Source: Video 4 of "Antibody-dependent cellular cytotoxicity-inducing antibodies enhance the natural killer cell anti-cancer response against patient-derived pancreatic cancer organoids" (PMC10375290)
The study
The authors grow organoids from tumours of pancreatic cancer patients, add IL-2-activated NK cells from healthy blood donors, and use live imaging to test what the NK cells do to the organoids, with or without the antibodies avelumab (anti-PD-L1) or trastuzumab (anti-HER2).

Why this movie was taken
It is the NK-cells-only condition, without antibody, of a set of three (Videos 4-6). Organoids (100 µm or less when sorted, about 200 per well) and NK cells were seeded together on a basement membrane extract layer. Brightfield is overlaid with red (CellTracker Red, loaded into the organoids beforehand) and green (caspase-3/7 dye in the medium, reporting apoptosis). No dye labelling of the NK cells is described. Single panel, 10x, one image every 30 min for 24 h; clock printed. Scale bar 400 µm; field 1.40 x 1.15 mm. The patient culture, NK donor and NK cell number are not stated for this movie.

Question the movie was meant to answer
What happens to the organoids and to the apoptosis signal over 24 h with NK cells and no antibody?

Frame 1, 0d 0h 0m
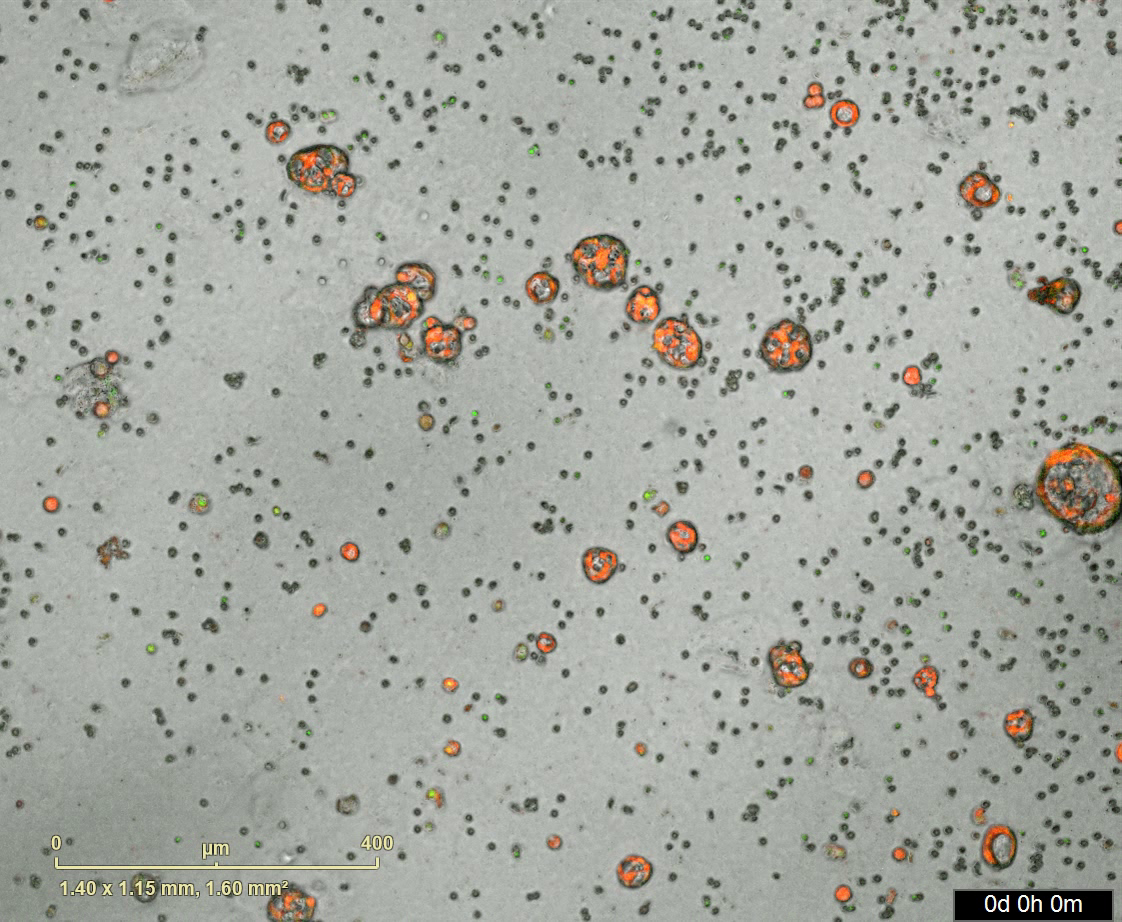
The tumour organoids are small balls and cysts of pancreatic cancer epithelium, sharing the matrix surface with roughly 750 unlabelled round cells about 10 µm across, which are almost certainly the NK cells. Several organoids keep ductal architecture, with a CellTracker-loaded wall around a clear lumen. Others look multi-chambered, and a few tumour cells sit alone. The largest, about 120 µm tall and partly outside the field, holds unstained material in its lumen, probably shed or dead cells.

From other work, NK cells crawl, test targets by contact and weigh activating stress ligands against inhibitory HLA class I. If activation wins, they deliver perforin and granzymes, which can trigger caspase-3/7, or engage death receptors. With no antibody here, CD16 has no added antibody to bind, so the movie tests this natural recognition alone. CellTracker is retained by intact cytoplasm, so its loss would suggest membrane leakage, while the caspase dye reports apoptosis.

At the start, attack has barely begun, if at all. Most NK cells are dispersed, with only a few touching organoids, whose outlines are mostly smooth. Caspase signal is confined mainly to scattered small cells and debris, probably NK cells or tumour fragments damaged in preparation. One ragged organoid beside caspase-positive debris already looks injured, so some death predates the co-culture's effects.

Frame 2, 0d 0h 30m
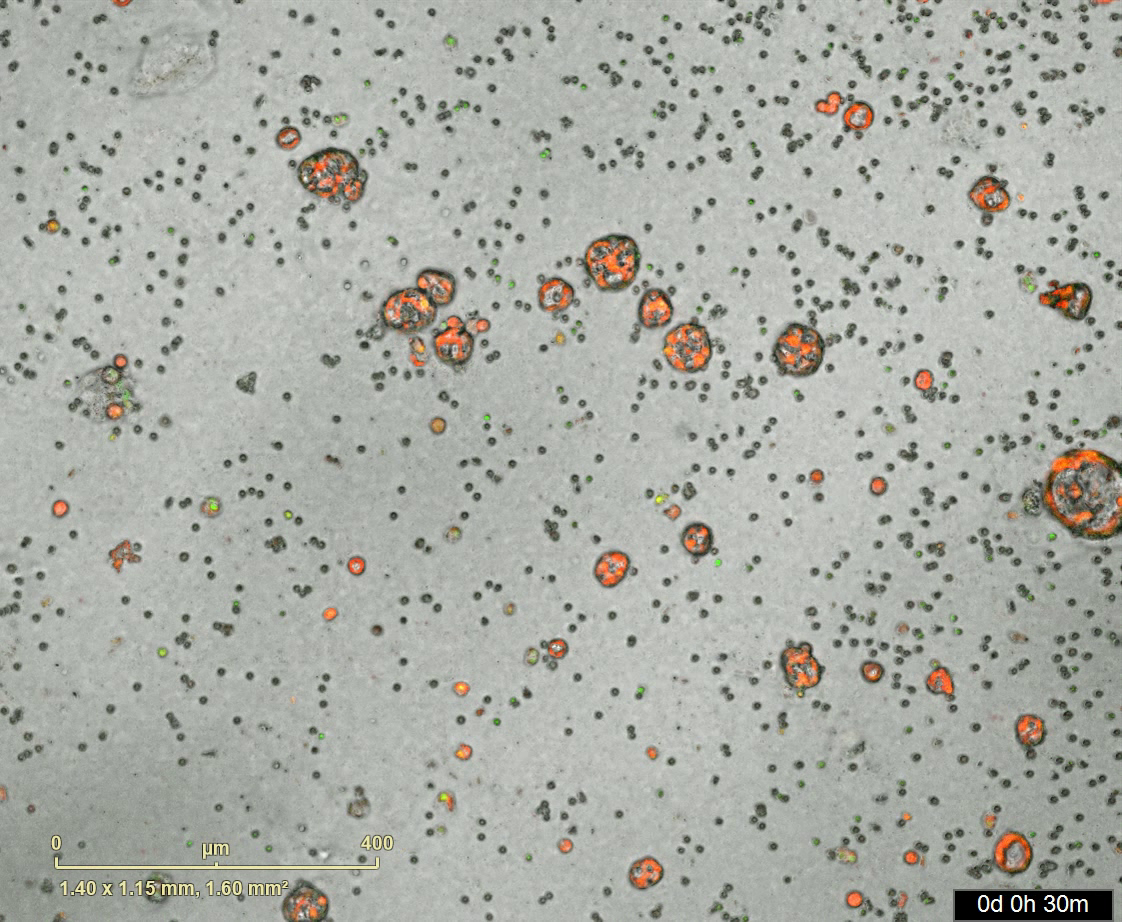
Most NK cells are not yet roaming. After allowing for the shared drift of the field, about 70% of the small round cells lie within 5 µm of where they were 30 min ago, and only a minority have moved further by crawling or being jostled. They are probably still settling and polarising: in another study, fresh primary NK cells stayed ball-like and elongated only after 6–10 h in culture (PMC5216932). No broad convergence on the tumour tissue is visible. The thin-walled organoid near the ragged, injured one has small round cells at and beside its rim, and its outline has become more angular. Whether those cells pulled on it or it reshaped itself cannot be told.

The epithelium is moving more. Touching organoids in two groups sit closer together, with a small bud drawn against its larger neighbour, and the chamber pattern has shifted in others. Actomyosin contraction and cadherin adhesion probably drive this, although rolling or refocusing could contribute.

No organoid shows a clear new caspase signal, and their CellTracker label is largely retained. Contact has therefore not yet led to detectable killing, as expected if recognition, granule delivery and caspase activation still lie ahead.

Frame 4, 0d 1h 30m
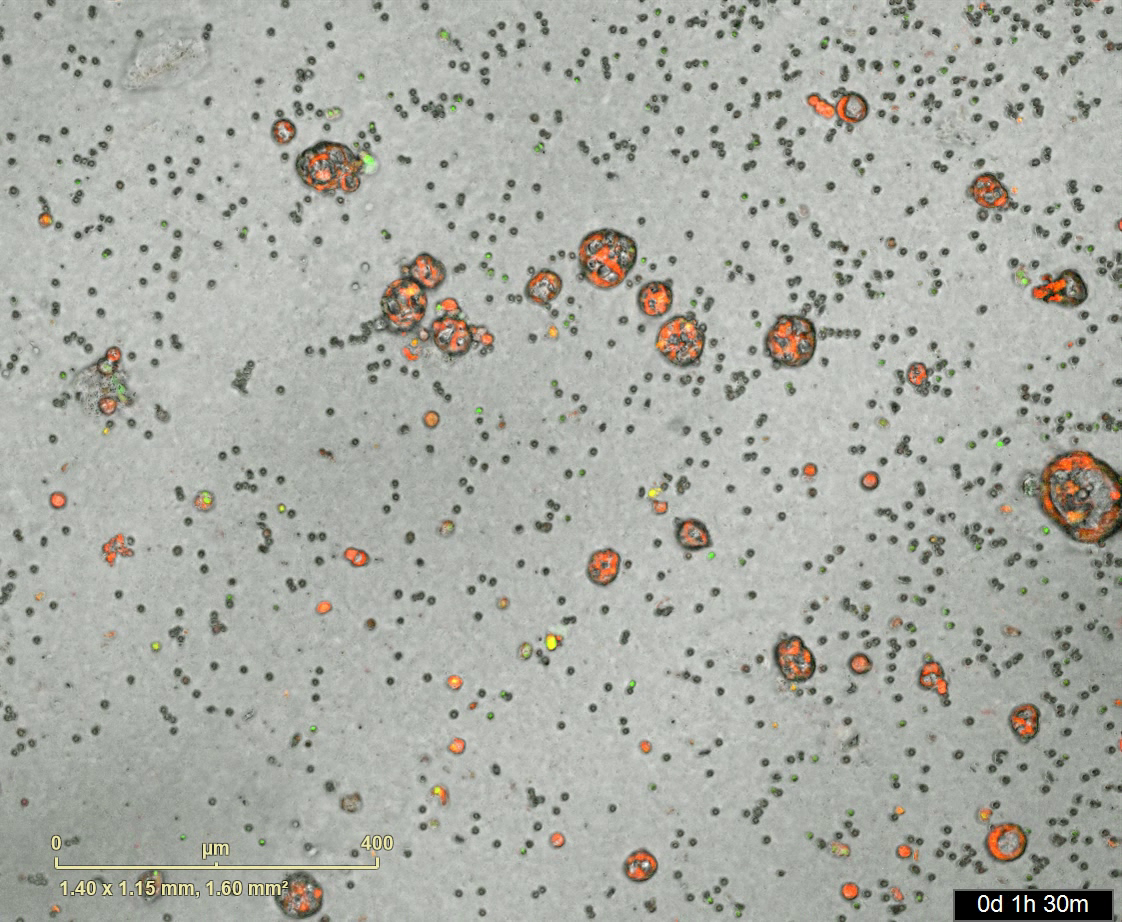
The first new apoptosis is now appearing at the tumour cells. A small CellTracker-loaded tumour cell or cluster, with a round cell against it at 0h 30m, switched on caspase-3/7 within the next 30 min and has since shrunk to a compact, bright body. Granzymes delivered by an NK cell could act this fast, but damage from dissociation or loss of attachment could also explain it. A second caspase focus arose at the edge of the large budded organoid and has brightened. It carries little CellTracker, so it could be a dying tumour cell that has leaked its dye or an attached NK cell.

NK cells are also gathering locally: several now touch a small tumour cluster, and two organoids have short files of cells leading to their rims, one lengthening over the hour. The cells may be following matrix tracks or chemokines, but neither is visible. Most organoids keep their CellTracker and caspase-negative walls, so killing, if this is it, is still focal.

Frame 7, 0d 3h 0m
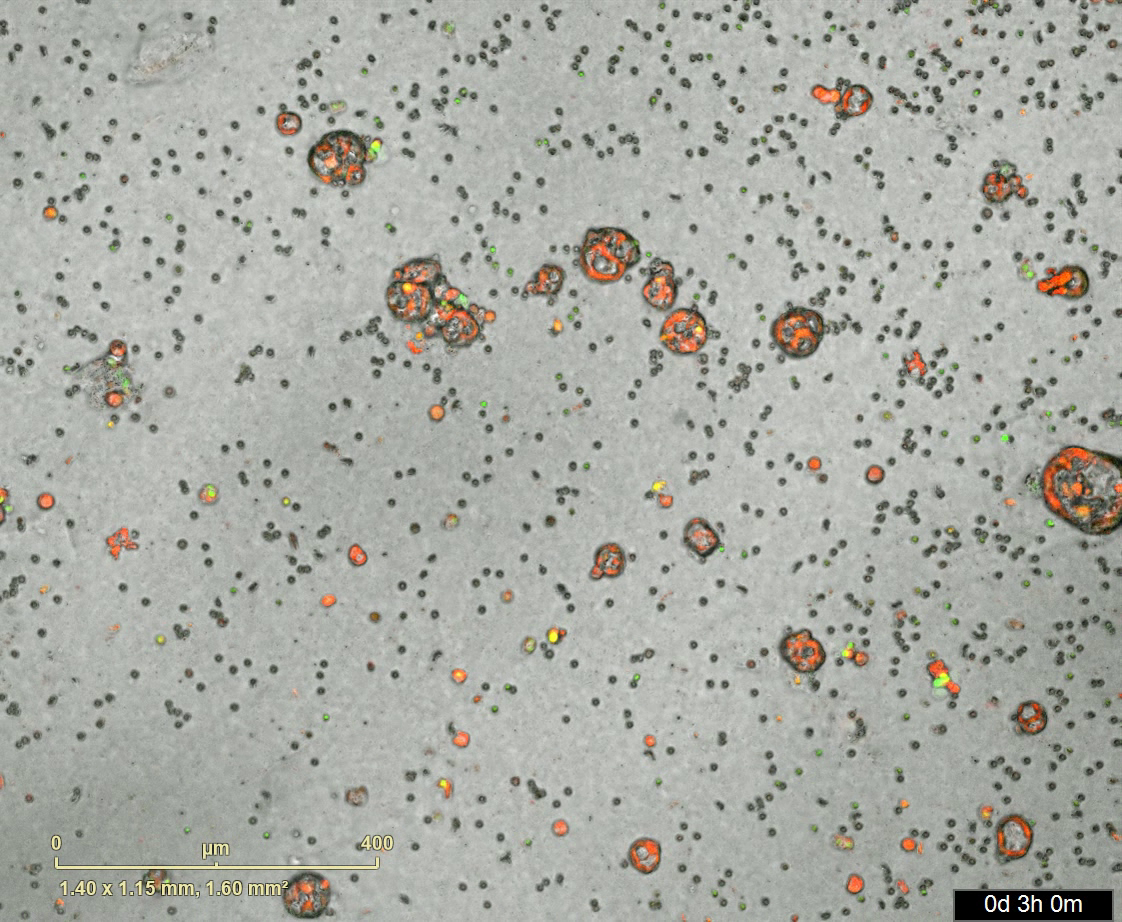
Killing is probably spreading from isolated foci into several small tumour structures. A rounded tumour cell or tiny cluster and a nearby elongated cluster both switched on caspase-3/7 by 2h 0m. The first then broke into compact pieces, while the second kept its bright focus beside CellTracker-loaded cells. A faint caspase focus beside a loaded bud in the drawn-together group, already there at 1h 30m, has also grown. Many lone tumour cells remain round and caspase-negative, so loss of attachment alone does not explain these deaths, though NK attack is still unproven.

Other epithelium is losing its shape without clear caspase signal. The small cluster surrounded by NK cells collapsed into a ragged, still-loaded remnant. The thin-walled cyst at the end of the chain kept its lumen until 2h 30m and has just caved in. Several other small organoids shrank, budded or became irregular. Contraction, cell extrusion or early injury could do this; retained dye argues against complete leakage. One such organoid now has a faintly caspase-positive body at its edge.

The file of NK cells beside one round organoid has shortened, with some cells still at its rim, and the other has lost its order. Most larger organoids remain intact and largely caspase-negative.

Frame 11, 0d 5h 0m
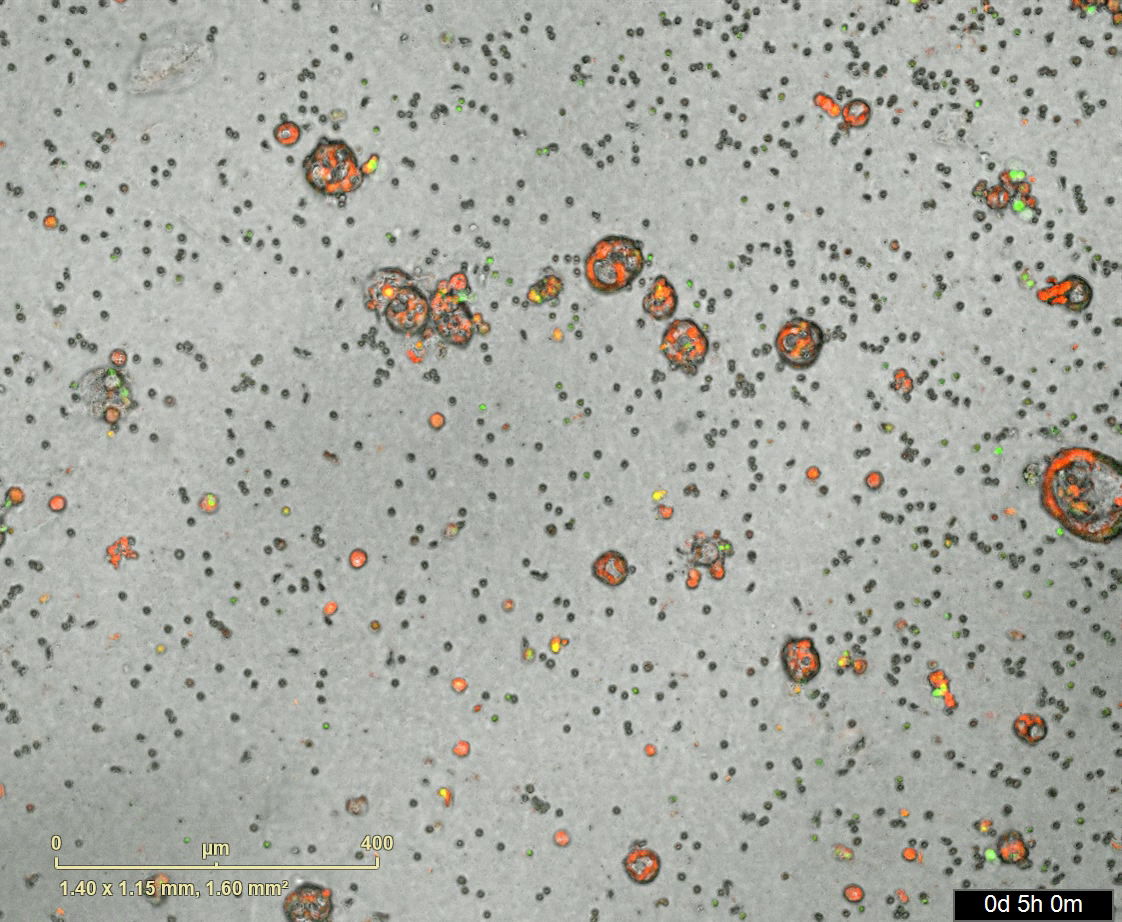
The attack, if NK cells are driving it, is now breaking down whole small organoids. In the small organoid with the faint caspase-positive body at its edge, that body brightened by 3h 30m, a second lit up by 4h 30m, and pale blisters swelled beside them while the wall fragmented. The blisters suggest membranes failing after caspase activation, as granzyme plus perforin damage could cause.

Elsewhere the epithelium lost its shape first. The cyst that caved in at the end of the chain was a loaded knot by 3h 30m, and its cells became caspase-positive from about 4h 30m. One smooth cyst became ragged within an hour and is now a pale core with loaded cells hanging off it and little caspase signal. In another thin-walled cyst the lumen shrank steadily from 3h 30m to a pinhole at 4h 30m, as contraction or fluid loss would do; by 5h 0m its wall had dimmed and broken up, with a caspase-positive body beside it. Contraction may thus precede or accompany the first deaths.

The drawn-together organoids are also fraying. Yet a budded organoid rounded up smoothly, another stays intact despite NK cells on its rim, and the ragged loaded remnant remains caspase-negative, so contact or lost shape does not guarantee rapid death.

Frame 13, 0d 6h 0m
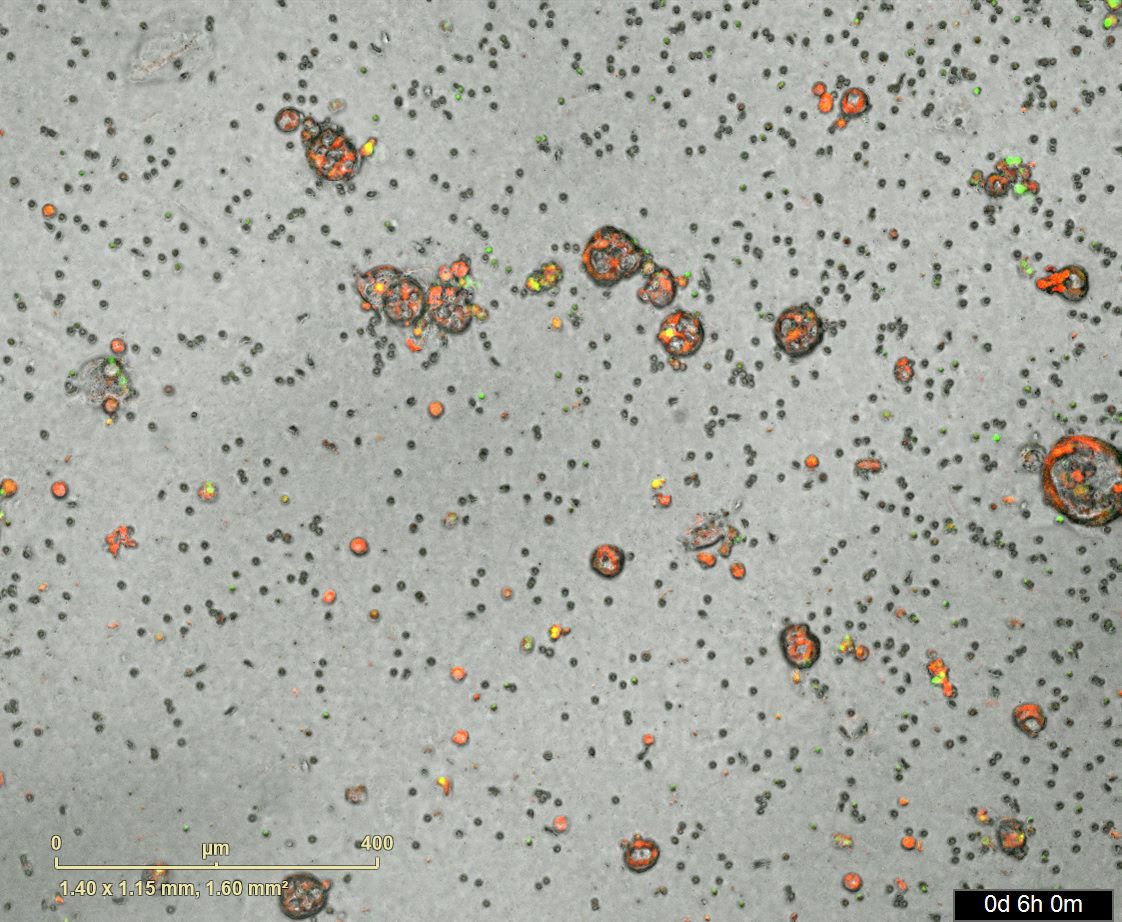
Injury is now reaching multicellular organoids that had looked largely sound, though caspase activation is still local. One of the chained organoids, free of any strong caspase focus at 5h 0m, holds a bright, CellTracker-loaded caspase focus by 6h 0m while keeping its outline, so at least one cell is dying within a standing epithelium. Its smaller neighbour turned paler and ragged without a comparable signal.

The organoid with an older caspase-positive body at its rim gained small round cells on another side by 5h 30m, then lengthened toward the adjacent small tumour structure, whose label dimmed. These may be NK cells gathering or epithelial cells being extruded.

A lone tumour cell became elongated and paler with no clear caspase signal, consistent with membrane leakage. Perforin damage could outrun apoptosis there, though flattening would also thin the dye. The pale core collapsed further, while the blistered organoid's swellings faded beside persistent caspase-positive bodies. The largest organoid still holds its wall.

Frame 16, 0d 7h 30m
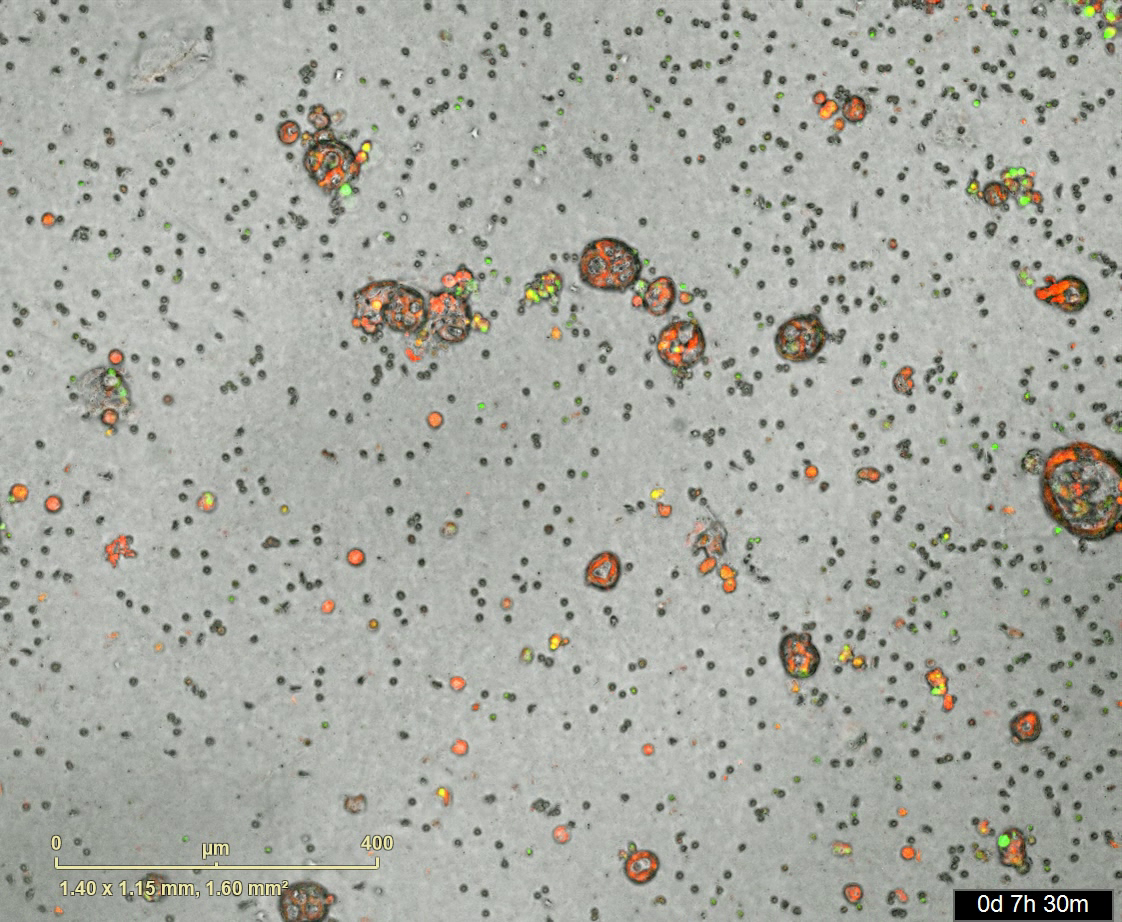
Apoptosis is being added at the margins of organoids already in contact with small round cells, rather than sweeping through whole epithelia. The budded organoid, which had lengthened, gained a second strong caspase-positive body on another part of its rim by 6h 30m; it has since become more compact, with a small ragged cluster at its other end. The thin-walled cyst that lost its lumen by 5h 0m, already speckled with caspase signal at 5h 30m, lit up strongly by 6h 30m and has kept that bright body beside CellTracker-loaded remains. The first fits contact killing of outer cells, though such bodies could be extruded dying cells or dying NK cells; in the second, apoptosis followed collapse of the wall.

Older injuries are progressing. The elongated caspase-positive cluster broke into beads, and loaded cells hanging from the collapsed cyst now show weak caspase signal, suggesting that apoptosis followed loss of the epithelium there too.

Several small cysts narrowed or lost their lumens without strong caspase signal, perhaps by contraction or fluid loss. The chained organoid with internal caspase foci still holds its outline, and the largest keeps its loaded wall, so local death has not yet become collapse.

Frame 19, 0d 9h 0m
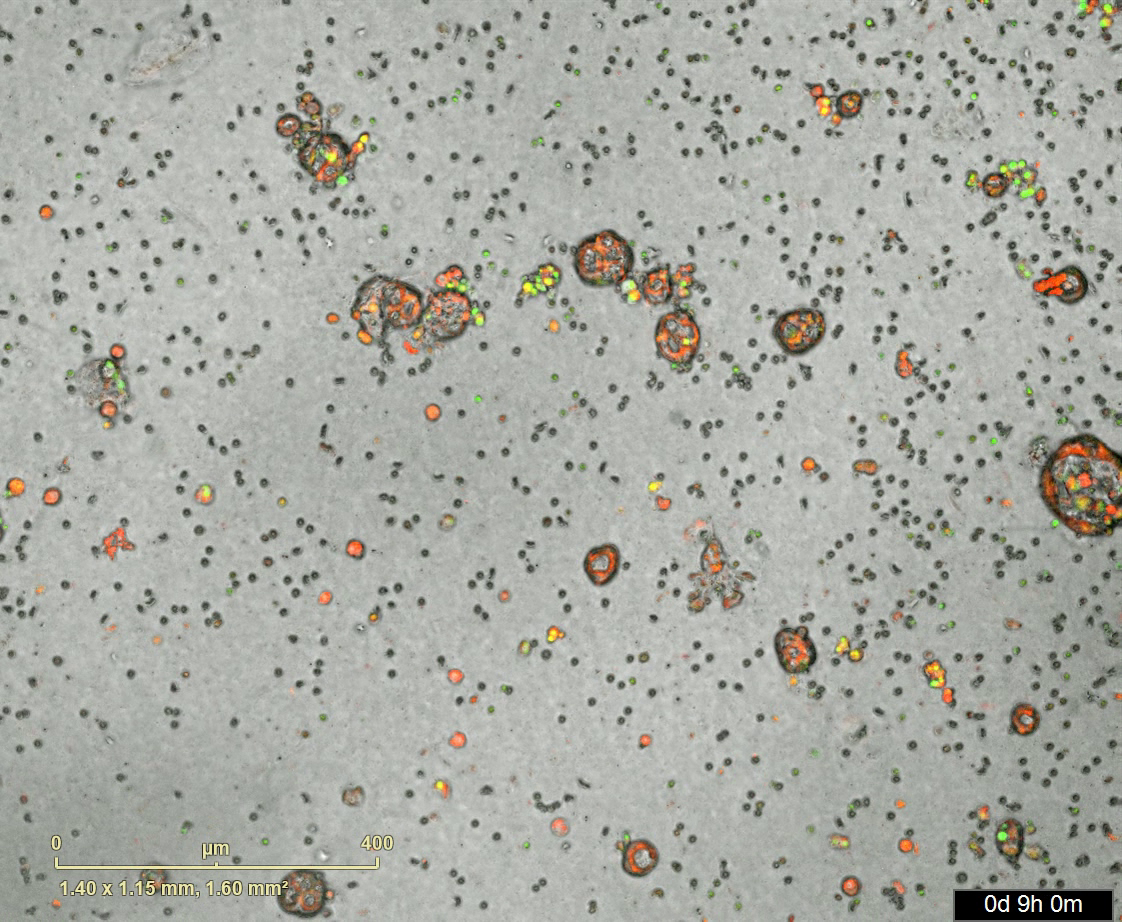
Tumour cells are now dying after they leave their epithelium, and apoptosis is also appearing inside larger organoids. The chain's small middle member shed loaded bodies from both sides between 6h 30m and 8h 0m, but its core kept a loaded, chambered ring, so it was trimmed rather than destroyed. One detached body was loaded and caspase-negative at 8h 0m and strongly caspase-positive by 9h 0m. In other epithelia, extruded cells die from lost attachment (PMC12619527), which could explain this order, though NK attack on the loosened cells would look the same.

The cells hanging from the collapsed cyst, compact and rounded at 7h 30m, opened by 8h 30m into flat, pale lobes with little caspase signal. The remnant lost about a third of its CellTracker signal in that hour and little in the next half hour. Spreading onto the matrix, which thins the dye, fits this as well as membrane leakage.

The budded organoid and an isolated one beyond the chain gained internal caspase foci by 8h 30m while keeping their outlines. In the largest organoid, the area of luminal caspase signal roughly tripled from 7h 30m, more than refocusing would explain; its wall remains loaded and largely caspase-negative, so its barrier is probably still holding.

